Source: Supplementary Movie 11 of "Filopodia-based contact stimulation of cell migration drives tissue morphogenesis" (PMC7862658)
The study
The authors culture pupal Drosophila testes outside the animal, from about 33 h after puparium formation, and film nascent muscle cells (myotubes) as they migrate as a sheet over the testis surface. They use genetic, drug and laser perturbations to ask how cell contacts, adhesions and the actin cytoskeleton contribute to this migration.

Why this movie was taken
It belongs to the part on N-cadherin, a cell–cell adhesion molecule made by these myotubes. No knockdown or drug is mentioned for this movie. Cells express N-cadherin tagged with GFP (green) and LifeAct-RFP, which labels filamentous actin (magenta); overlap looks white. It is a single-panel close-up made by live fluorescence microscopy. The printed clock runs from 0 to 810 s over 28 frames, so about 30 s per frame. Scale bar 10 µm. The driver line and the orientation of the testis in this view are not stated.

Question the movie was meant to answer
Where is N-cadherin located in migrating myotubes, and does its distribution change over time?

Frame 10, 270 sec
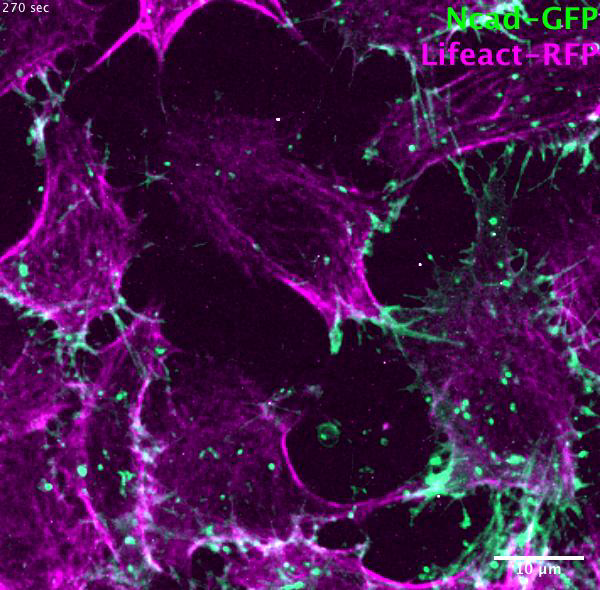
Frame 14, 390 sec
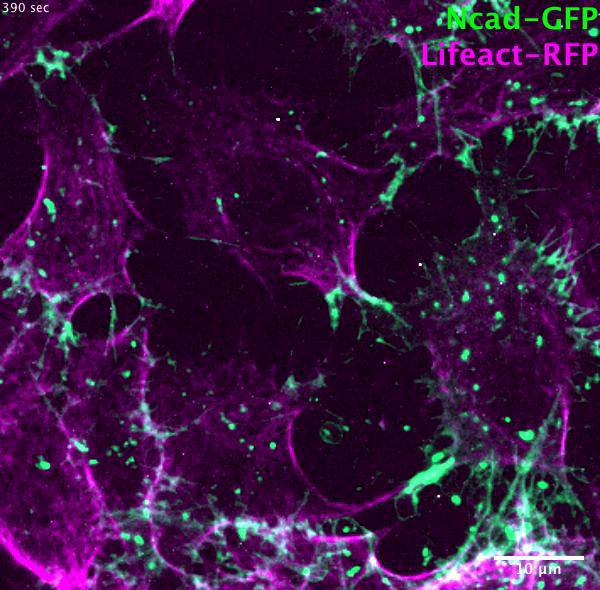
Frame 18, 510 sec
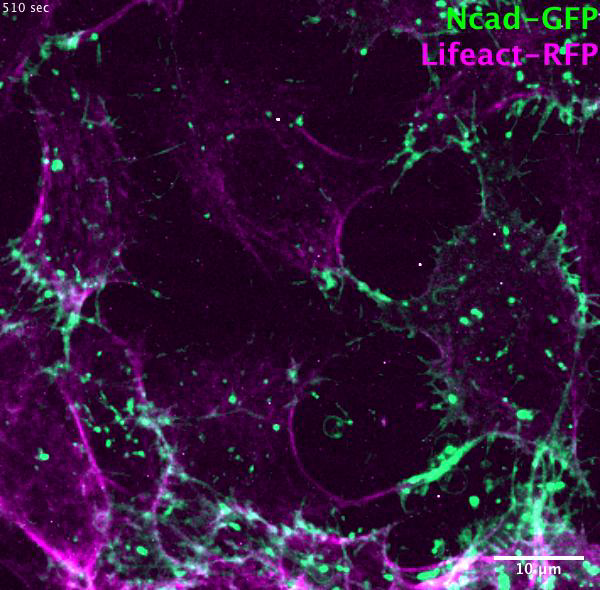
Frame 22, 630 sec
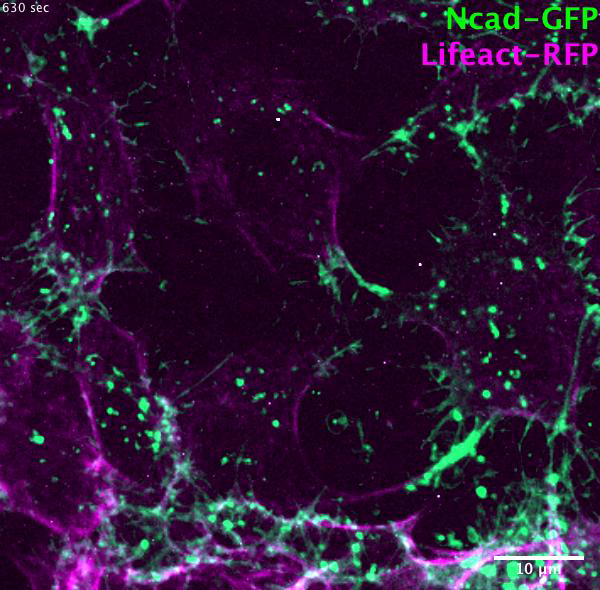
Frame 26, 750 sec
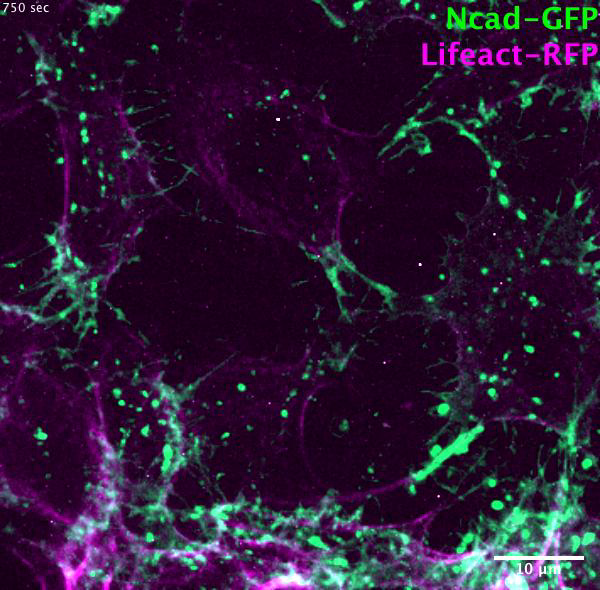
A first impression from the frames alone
N-cadherin fragments in a vacated gap may serve as stepping stones for renewed contacts. Seen: after the bridge to the lower cell breaks by 240 s, N-cadherin fragments remain near that cell's corner. Later, straight or forked N-cadherin pieces lie in the same space (about 570-690 s), some with no visible connection to a cell. By 750 s a process meets a forked piece, and by 780-810 s strands from the central cell's fork and the lower cell's edge join in a branched thread there. Inference: cadherin-coated membrane left behind could still bind cadherin on new processes, giving a lost contact a place to re-form. The pieces may instead be tips of thin processes below detection, or belong to cells that carry little label.

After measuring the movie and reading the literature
Drifting cadherin pieces are probably dimly linked filopodia
In one gap between migrating fly muscle cells, pieces of an adhesion protein that seem to float free, and seem to seed a new contact, are more likely parts of thin cell extensions than debris left behind, though several pieces never show a link to a cell.

The test that would settle this, a stable membrane marker in 3D, cannot be run on this movie. Everything below rests on one gap in one movie.

When nascent testis muscle cells pull apart, N-cadherin-rich bridges between them can break. One such break is real here. The green link from the central to the lower cell is lost at about 210-270 s, and a continuous green strand is back by 810 s. In between, pieces of N-cadherin appear in the gap. The question is whether they are debris that helps the cells to meet again.

Most of what is seen fits living filopodia better. A left-behind fragment should keep its place, as one small dash near the central cell does, with overlap between frames mostly near 0.7. Corridor pieces overlap by only 0.15-0.47 in frames 14-23. In 5 of 12 enlarged frames a piece visibly meets a cell or the patch at the lower cell's corner, judged by eye. The forked piece of 630-690 s grows out of that patch as a shaft and then splits. The patch carried LifeAct signal (65 against 29 in bare gap at 270 s), so it is best read as part of the lower cell.

Part of the explanation is inferred. In frames 16, 18, 19 and 21 I see no link. Faded red signal and zero-clipped green could hide one, and the authors warn of such bleaching in filopodial tips. In their LifeAct-EGFP movie similar gaps are crossed by many thin filopodia. But direct evidence for hidden links is mixed: an actin strand crosses the gap at 360 s (37.4 against 30.6), yet in several other frames LifeAct does not exceed the null. Red signal on the pieces does not help, because the static dash has it too.

The stepping-stone prediction came out positive in the corridor: pieces were reached by cell-attached signal within four frames in 11 of 16 piece-frames, against 0.30 at matched points. These counts repeat the same pieces, and attached filopodia would give the same result. The dash (0 of 6, one object) and the ring area (0.02 against 0.03) were not preferred. So seeding is not shown, and not excluded.

The source paper reports N-cadherin along filopodia that form initial contacts and new protrusion where one has retracted. Fig. 4g follows this bridge but ends at 210 s. Only the later break and re-formation of this single bridge is unreported, and it is of a reported kind. The searches found no cadherin remnants that seed a lost contact.

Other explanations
1. Detached cadherin membrane that seeds new contacts (the reader's reading), about 8%. For: corridor pieces are reached by cell-attached signal within 4 frames in 11 of 16 piece-frames (0.69) against 0.30 at distance-matched points; the excess holds at all 9 threshold and horizon settings, and over the whole window residues also exceed control (0.25 against 0.15, n=101). Against: one site, repeated counting of the same pieces, the same excess expected from attached filopodia, and no preference at the dash (0 of 6 piece-frames of one object, control 0.22) or the ring area (0.02 against 0.03, n=59). The dash sample is too small to exclude a preference.

2. Detached remnants without effect, about 8%. The dash at (299,283) hardly moves over the last 20 frames and may be one; it may equally be a matrix attachment.

3. Processes of another layer or of little-labelled cells, about 9%. A round object in the gap resembles the rings labelled 'ring canals' in Movie 20; no 3D data are available.

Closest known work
Nearest: PMC7862658 (source, opened): same cells and same movie; N-cadherin along filopodia that form initial contacts, and re-protrusion where a protrusion retracted (shown with the Rho1 sensor, not N-cadherin). Left as new: only one unreported later event, the loss and re-formation of this bridge after 210 s.
PMC5769643 (opened by passage): Cad-N at testis myotube contacts and on filopodia at contact sites; no remnants in the passages read.
PMC9786993 (opened by passage): migrasomes and retraction fibres left by migrating cells; left membrane, but no cadherin seeding of contact in the passages read.
PMC3788765 (abstract only): transient filopodia-filopodia contacts between dendrites.
Six literature searches gave no report of cadherin remnants that re-seed a lost contact; this is a limited search of titles and abstracts.

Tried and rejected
Global drift by phase correlation gave inconsistent shifts, because the cells move; the fixed bright specks are probably camera pixels and cannot exclude stage drift, but the dash, which is in the sample, stays in place. A first residue finder gave 493 hits over the whole field, mostly within dim cells, and was not used. The contact test used thresholds 15, 25, 40 and horizons 2, 4, 6: corridor above control in 9 of 9 settings, dash 0 in 9 of 9, ring area about equal to control. It is not independent evidence, because the same pieces count in several frames. LifeAct path tests are mixed and may carry colour-compression noise next to green objects. The link count (5 of 12 frames) is by eye and unblinded; an automatic per-piece count was not made.

